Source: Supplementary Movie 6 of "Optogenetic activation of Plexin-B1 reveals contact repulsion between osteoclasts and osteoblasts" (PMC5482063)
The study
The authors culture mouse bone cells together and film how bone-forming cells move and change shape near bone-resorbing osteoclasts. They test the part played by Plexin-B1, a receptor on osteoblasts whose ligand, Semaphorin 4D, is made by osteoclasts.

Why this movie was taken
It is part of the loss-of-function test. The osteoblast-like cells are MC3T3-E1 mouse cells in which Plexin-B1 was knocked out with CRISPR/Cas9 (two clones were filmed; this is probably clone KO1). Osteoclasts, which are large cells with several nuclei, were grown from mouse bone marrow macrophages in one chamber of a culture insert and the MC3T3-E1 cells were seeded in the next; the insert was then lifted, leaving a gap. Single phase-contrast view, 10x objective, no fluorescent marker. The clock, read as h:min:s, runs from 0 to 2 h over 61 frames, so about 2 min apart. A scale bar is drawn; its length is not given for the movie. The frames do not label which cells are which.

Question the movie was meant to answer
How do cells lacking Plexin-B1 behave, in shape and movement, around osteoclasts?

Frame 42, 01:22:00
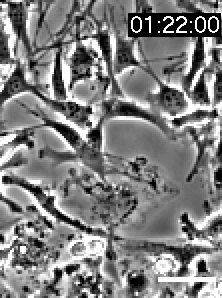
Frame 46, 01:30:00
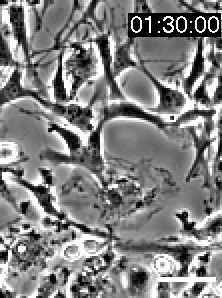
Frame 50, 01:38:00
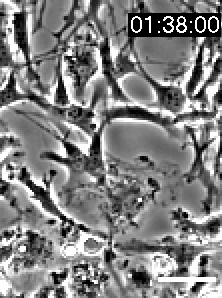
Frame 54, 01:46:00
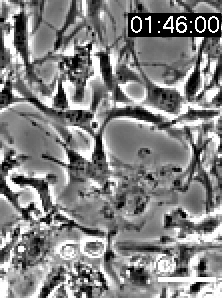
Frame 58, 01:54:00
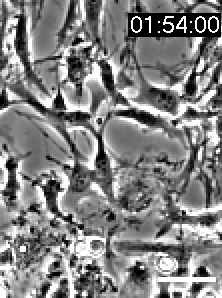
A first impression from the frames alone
A presumed knockout cell collapses to a small wedge while bordering the granular ruffling cell. Seen: until about 88-90 min this cell is a tall dark bar lying along the pocket that holds the granular cell. From about 92 min its upper part thins to a thread, and its body shortens to a small triangle seated on the neighbouring knockout cell. By 114-120 min the body is well under half its earlier length and has not re-extended. At 116 min a dark process of the granular cell points at or reaches the wedge's tip. The notes do not follow this cell, and it weakens their conclusion that retraction without Plexin-B1 is only local. Inference: if the granular cell is osteoclast lineage, this could be a Plexin-B1-independent contraction (for example through another plexin or an ephrin pair). Alternatives are sliding under the neighbour, squeezing by converging neighbours, detachment, or early death. The cell's identity is not labelled.

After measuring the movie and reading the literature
Crawling cell pulls in its tail and shortens
One slim, presumed bone-forming cell beside a ruffling granular cell does shorten to a small wedge, most likely because its moving rear catches up with a front that has slowed against a neighbour; nothing ties the shortening to the granular cell, although contact cannot be excluded.

First, what is missing. The cause of the shortening is untested: there is no membrane label, lineage marker or inhibitor, and the argument rests on one cell. The one area test I could run, whether the neighbour gains dark area as this cell loses it, showed no lasting gain.

The shortening itself is seen. A slim presumed knockout cell goes from about 40 px near 70 min to 11 px at 120 min, and its dark area from 345 to 93 px; a second method agrees after 80 min. The field does not drift.

It is better read as a crawling cell whose rear catches up with its front than as repulsion. The cell travels towards the gap for most of the movie. Its rear moved at 0.73 px/min before the shortening and 1.02 px/min after; its front fell from 0.94 to 0.43. The front therefore accounts for about 64% of the change and a faster rear for about 36%. The centroid never reverses. Contact repulsion in the paper is collapse of the contacting protrusion and a turn away.

Contact with the granular cell does not predict the change. Ruffles were as near at 38-76 min, without shortening, as at 82-90 min, around onset. Gap against later shortening gives Spearman -0.23, p=0.17, the wrong sign for a contact trigger. This is a weak test, and nearness at onset keeps the rival alive. The process that reaches the tip at 116 min comes too late to start it.

Among three scored cells bordering the granular cell, one collapses. The right-hand one brings its rear forward and keeps most of its area until the mask breaks at 120 min; the lower one keeps its area. One cell separated from the granular cell also shrinks to a wedge, but it touches the osteoclast front and its mask was clipped. A KO2 spindle in movie 7 shortens from 59 to 42 px yet keeps its area, so it supports tail retraction and speaks against it as the whole story. The 73% area loss was found in no other movie, though three were only skimmed.

The paper's Fig. 1e shows this field but follows another cell, and Fig. 1f allows a small residual collapse in knockouts. Supplementary Figs 1, 2 and 4 do not show this cell. Abrupt retraction of a narrow tail is known in fibroblasts. I claim only that this one cell shortened, and that ordinary tail retraction is its likeliest cause, at about 65%.

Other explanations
Plexin-B1-independent contraction driven by the granular cell: about 10%. For: the ruffles were also near (3-5 px) at 82-90 min, around onset; the rear sped up then; a process touches the tip at 116 min. Against: ruffles were equally near (3-5 px mostly) at 38-76 min with no shortening; gap against shortening over the next 6 min gives Spearman -0.23, p=0.17, sign opposite to a contact trigger. This test is weak: overlapping windows, a 3.2 px floor in the gap measure, and a gap that widens simply because the cell shrinks. 2 of 3 scored bordering cells did not collapse.
Squeezing by converging neighbours: about 12%. For: the pocket narrows and the lower neighbour flattens after about 104 min (by eye). Against: width stays 10-14 px.
Early death or detachment: about 8%. For: it darkens (mean 33 to 24) and shrinks to the end. Against: no blebs or bright rounding; the movie stops at 120 min.
Segmentation artefact: under 3%; two methods agree.
Sliding under or over the neighbour is a component of the best explanation, about 50%, unresolved.

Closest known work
Nearest: PMC10881163 (passages opened): fibroblasts show irregular, abrupt retraction of a narrow trailing edge, often seeming passive on release of adhesions. Same: narrow tail drawn in. Differs: its experiments are on keratinocytes, no co-culture; it does not describe loss of most of the visible area.
PMC5482063 (source, opened): same movie; scores protrusion collapse on contact, with a low residual in KO. Differs: not rear retraction behind the front.
PMC6589087 (passages opened): EphB2-dependent repulsion of fibrosarcoma cells by epithelial cells. Differs: leading edge retracts and cells separate; here the rear shortens and heading is kept.
PMC1890291 (abstract only): Plexin-B1 is redundant in mouse development.
Left as new: only the unexplained 73% area loss in one cell, which may be optical.

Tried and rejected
Abrupt collapse at 92 min: rejected, shortening starts at 78-84 min. Trigger by the 116 min contact: rejected on timing. Stage drift: rejected. Contact distance as predictor: no support, but a weak test. Transfer of dark area to the neighbour: not demonstrated. Discarded measurements: wrong debris window; fixed-base segmentation before 80 min; movie 7 at threshold 90, frames 9-11, merged cells; 80 min distance outlier of 24 px; right-hand cell at the stricter threshold, which switched between thread and body.

